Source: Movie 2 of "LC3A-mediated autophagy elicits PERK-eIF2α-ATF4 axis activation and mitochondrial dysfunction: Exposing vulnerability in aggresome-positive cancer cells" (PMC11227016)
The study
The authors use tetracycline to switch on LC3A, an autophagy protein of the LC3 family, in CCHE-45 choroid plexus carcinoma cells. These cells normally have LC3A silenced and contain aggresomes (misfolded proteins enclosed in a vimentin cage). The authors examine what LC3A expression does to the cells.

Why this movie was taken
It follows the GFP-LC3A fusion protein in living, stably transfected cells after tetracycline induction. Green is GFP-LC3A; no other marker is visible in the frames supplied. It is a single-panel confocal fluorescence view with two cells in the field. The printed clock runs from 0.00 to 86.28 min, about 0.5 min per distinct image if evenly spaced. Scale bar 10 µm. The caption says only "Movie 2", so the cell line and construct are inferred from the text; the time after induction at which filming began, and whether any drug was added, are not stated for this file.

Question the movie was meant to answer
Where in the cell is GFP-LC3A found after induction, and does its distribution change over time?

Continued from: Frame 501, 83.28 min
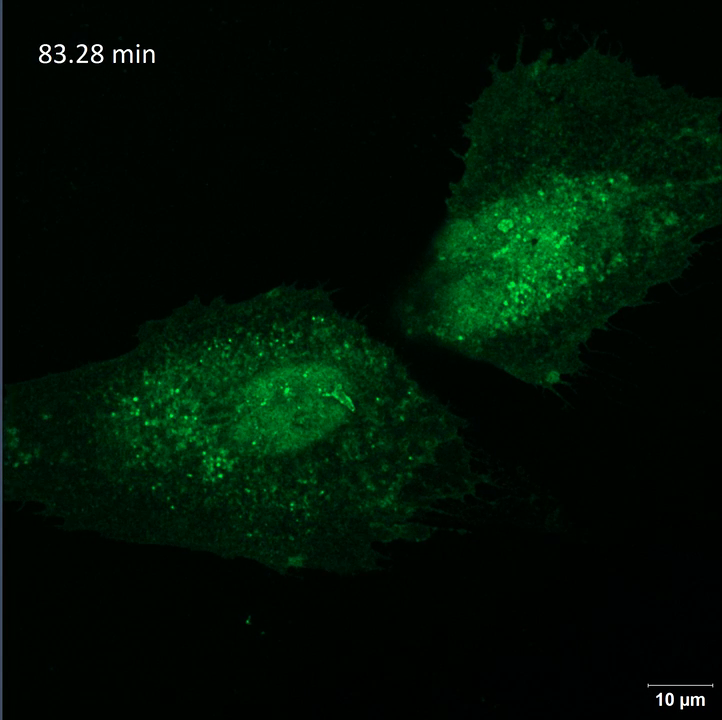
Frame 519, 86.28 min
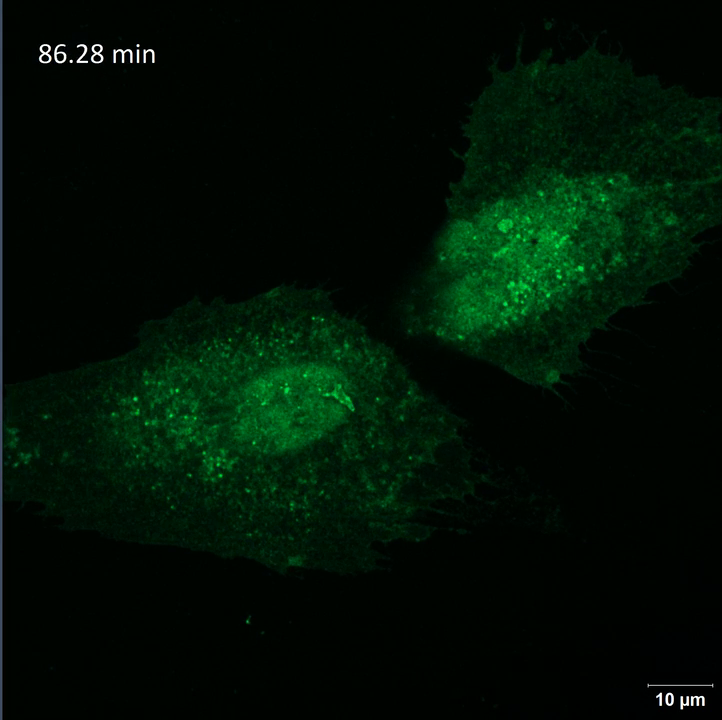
GFP-LC3A stays on the same perinuclear vesicles to the end of the movie. Signal in both cells still climbs slightly to about 84 min, then puncta soften and dim to about a fifth below their 83.28 min level while both diffuse nuclear pools end almost unchanged. ATG4 releasing LC3A from membranes could contribute. However, the loss of sharpness in both cells at once, the compact focus included, fits a small focus change better than coordinated release.

The lower cell's rimmed body keeps its width, position and side branch, though its interior looks slightly more filled. The upper cell's body stays filled and mottled. Neither is convincingly remodelling.

Over the whole movie, LC3A occupies long-lived vesicles around the nucleus plus a soluble pool in nucleus and cytoplasm. Since 43.88 min the nuclear pool has risen more than threefold in both cells while the vesicles gained little, which would suit continued synthesis of soluble LC3A, with focus or detection changes not excluded. The vesicles could be tethered, or turn over slowly, but the margin's spikes are equally still, so reduced activity of the whole cell may explain their persistence. Without a lysosomal inhibitor or vimentin marker, flux and aggresome removal remain untested.

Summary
Known from other work: soluble LC3 is lipidated onto growing autophagosomes, and is released by ATG4 or degraded after lysosomal fusion; EGFP-LC3 also has a nuclear pool that exchanges slowly with the cytosol [PMC2843706]. In CCHE-45 cells, re-expressed LC3A formed cytoplasmic puncta that surrounded aggresomes and colocalised with LAMP2 [PMC5556083]. GFP-LC3A reports the free and membrane-bound pools, but not flux.

At 0.00 min both cells held crowded cytoplasmic granules, a weaker nuclear pool, and, in the lower cell, one compact focus within the nuclear outline. Signal dimmed until about 10 min. Fine puncta were distinct in the upper cell by 11.95 min, and puncta in both cells became more prominent through about 29 min. By 43.88 min thin outer cytoplasm was emerging, so the optical section had probably moved toward the attached surface. From then until 86.28 min the same perinuclear vesicles stayed in place while diffuse LC3A climbed, more than threefold in both nuclei. Large irregular bodies came into view after about 47 min. Focus drift probably contributed to most puncta changes; wholesale vesicle clearance was not seen.

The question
Partly answered. Location is clear: GFP-LC3A occupies puncta concentrated around the nucleus, a diffuse pool in cytoplasm and nucleus, and a few larger bodies (43.88, 75.30 and 86.28 min). Its apparent distribution changes, from crowded granules (0.00 min) to discrete puncta (11.95 and 43.88 min), then to the same puncta against a much stronger diffuse pool (75.30 and 86.28 min). The early change cannot be separated from a moving section, because cell outlines, nuclear edges and vacuoles changed with it. The later rise in diffuse LC3A would fit continued synthesis under induction, but the two cells waver in step, so focus or detection changes contribute. Stable vesicle positions after 43.88 min are the firmest temporal result. Two cells, no uninduced control, and no vimentin or lysosome marker leave induction effects, aggresome contact and flux untested.

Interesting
1. The lower cell's compact focus stays anchored throughout, although it dims relative to its surroundings. It could be a nuclear LC3A assembly, a fusion-protein aggregate, or a body pressed against the nucleus. Anchoring is well supported; identity is not. Test with z-stacks, a lamin marker, FRAP and a lipidation-defective G120A mutant.

2. Large bodies appear near or over both nuclei: in the lower cell a branched strip about 1.3 µm wide whose interior dims by about 71 min to leave a bright rim, and in the upper cell a mottled body about 2 µm across. They could be LC3A-decorated endolysosomes, basal membrane folds or, for the upper one, an aggregate. The strip's rim is clear and its width steady from about 55 min; remodelling is not shown. Test with LAMP1 and membrane markers, z-stacks and correlative electron microscopy.

3. Nearly all perinuclear vesicles stay put for over 40 min, and the cell margin's spikes are just as still once visible. The vesicles could be tethered, caged by vimentin or stalled before fusion, but cooling, phototoxic stress or loss of viability would still everything at once. Persistence is fairly certain; the cause is a guess. Test first with a viability dye, temperature control and a mobile organelle label, then vimentin and lysosome labels, tandem RFP-GFP-LC3A, bafilomycin, and microtubule or vimentin disruption.

